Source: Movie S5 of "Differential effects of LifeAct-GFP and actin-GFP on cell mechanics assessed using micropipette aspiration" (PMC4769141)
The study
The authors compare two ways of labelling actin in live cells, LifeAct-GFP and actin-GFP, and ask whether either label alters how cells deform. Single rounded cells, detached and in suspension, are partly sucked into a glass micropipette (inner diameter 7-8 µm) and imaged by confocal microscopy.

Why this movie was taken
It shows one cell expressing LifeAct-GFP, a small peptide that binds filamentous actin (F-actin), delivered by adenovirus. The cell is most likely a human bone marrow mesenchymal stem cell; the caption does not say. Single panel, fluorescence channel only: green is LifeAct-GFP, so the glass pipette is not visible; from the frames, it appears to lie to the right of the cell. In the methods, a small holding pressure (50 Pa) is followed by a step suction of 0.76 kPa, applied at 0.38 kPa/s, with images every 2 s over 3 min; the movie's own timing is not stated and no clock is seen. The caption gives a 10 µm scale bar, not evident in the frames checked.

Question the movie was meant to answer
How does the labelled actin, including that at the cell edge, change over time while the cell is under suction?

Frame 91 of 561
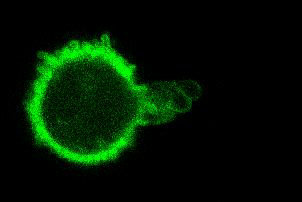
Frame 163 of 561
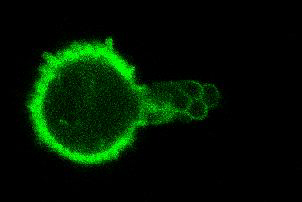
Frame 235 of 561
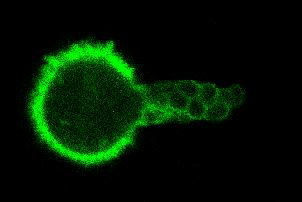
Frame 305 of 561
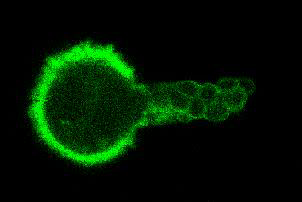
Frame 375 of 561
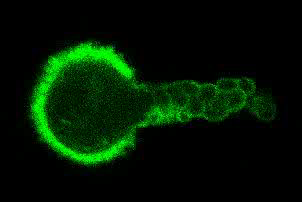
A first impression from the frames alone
Successive blebs break out beside one another, often on alternating sides, and pack as a two-abreast chain. Seen: new lobes form mostly beside the lobe that has just gained a rim. The side often switches: upper at 91, lower by 129, upper at 161, lower by 193, upper at 235, upper again at 289-305, lower at 321-353, upper by 401-433. Many lobes are roughly half the channel width. Inference: each newly assembled cortex reinforces its own patch, so the next membrane detachment falls on the less mature neighbour. Confinement to a channel about two lobes wide could make this a zigzag. The side of failure would then carry a short memory of where actin last assembled. It is not perfectly alternating, and one optical plane hides lobes above and below.

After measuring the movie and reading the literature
Sucked-in cell front advances by side-by-side blebs
When this one stem cell is sucked into a narrow glass tube, its front advances by about ten small bubbles that break out beside one another, often but not reliably on the opposite side from the last, and not preferentially where the actin rim is youngest or dimmest.

What could not be tested comes first. One optical plane, no membrane dye and no perturbation mean that the cause of each detachment, and lobes above or below the plane, are out of reach. The rule discussed below rests on ten lobes in one cell, with limited support from a second.

What is seen: the tongue of a stem cell in a pipette advances by separate lobes, each dim at first, then outlined by LifeAct, then followed by another beside it. The movie contains only about 70 distinct images. The ten in-plane lobes run lower, upper, lower, upper, lower, upper, upper, upper, lower, upper. Seven of nine steps switch side, but shuffled order gives p=0.12. The lead of the upper over the lower front swings between about +18 and -16 pixels, and the direction of lateral advance reverses several times, without a formal null.

The proposed mechanism is not supported. If fresh cortex protects its patch and the less mature neighbour breaks, births should fall on young, dim rims. Rims were brighter inside the birth window than outside in 8 of 8 births, and the site was older than the median in 6 of 8. LifeAct showed a net rise before failure at 6 of 8 sites, though L6 and L10 dimmed just before. The second cell showed no age or brightness bias either way.

A simpler description is that the lagging side goes next. It fits 6 of 9 births; three (L2, L7, L8) broke out on the side already ahead, and 6 of 9 is compatible with chance. Window percentiles favour it in 8 of 8 (mean 0.79), but simple inside-outside means in only 5 of 8. The automatic test is positive in both cells, yet its time-shift null is biased in that direction, and S3's effect is small when measured from zero. I therefore hold it at about 45%.

Repeats: S3, with brightfield S2, shows side-by-side lobes; S4 shows two blebs in single file, so two-abreast packing is not obligatory. Actin-GFP is too noisy.

The source paper reports repeated blebbing and counts multi-blebbing cells, but the text and two figures opened do not say where the next bleb arises; Figs. 1 and 3 were not opened. A sister paper mentions 'three dimensional blebbing'. Back-and-forth serpentine bleb advance is published for confined WAVE-null neutrophils. What remains is a new setting for a known kind of behaviour.

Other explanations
1. Random order in a channel about two lobes wide (about 25%). For: side order p=0.12; 6 of 9 on the lagging half; lag test biased by its null. Against: window percentiles 8 of 8.

2. Processive or serpentine 'circus' blebbing, detachment spreading sideways and reversing (about 20%; may be the same process seen differently). For: diagonal streaks and alternating sweep slopes. Against: discrete lobes with actin walls; S3 sweeps mostly do not reverse.

3. A chain winding round the pipe axis, cut by one plane (about 5%, untestable here). For: lobes at 321-433 stay dim. Against: sweeps seem to cross the midline in plane.

4. Youngest or weakest neighbour fails (about 5%). See counts above; L6 and L10 dimming is the only support.

5. Failure at notches between lobes. Concavity percentile above 0.5 in 5 of 8, mean 0.51, no bias; L3 ranked 0.00. The smoothing is coarse.

6. Artefact. Drift, focus or repeated frames cannot create persistent new lobes, and brightfield S2 independently shows side-by-side lobes in the S3 cell.

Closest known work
Nearest opened: PMC6805013 (passages): confined WAVE-null HL-60 neutrophils advance by processive blebs in a back-and-forth 'serpentine' with reversals, compared there with 'circus movements'. Same: sideways, reversing, bleb-based advance of one front. Differs: cell-driven, Rac zone, no imposed suction; 169 reversals there against about five sign changes in one cell here. What is left as new: the setting (passive aspiration of a stem cell) and discrete side-by-side lobes.

PMC4255193 (passages opened): same group, hMSC aspiration; 'some cells has shown three dimensional blebbing' but treated as unidirectional. No site analysis in the passages read.

PMC5532237 (passages opened): Dictyostelium bleb sites predicted from geometry, favouring concave regions. Differs: no concavity bias found here, no suction.

PMC4769095 and PMC5051935: search listings only, not opened.

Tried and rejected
Strict alternation: not significant, p=0.12. Weak-rim failure: rim brighter inside birth window in 8 of 8, though 3 of 8 ranked below median. Notch failure: no bias. Age rule: S5 only, not S3. Lag rule: kept but weakened (6 of 9 births; biased shift null; S3 small from zero). S3 sweeps mostly upper first from x=184, weak at 200-208. Not done: lobe diameters, a null for sweep reversals, birth-by-birth analysis of S3, movies S1 and S6.

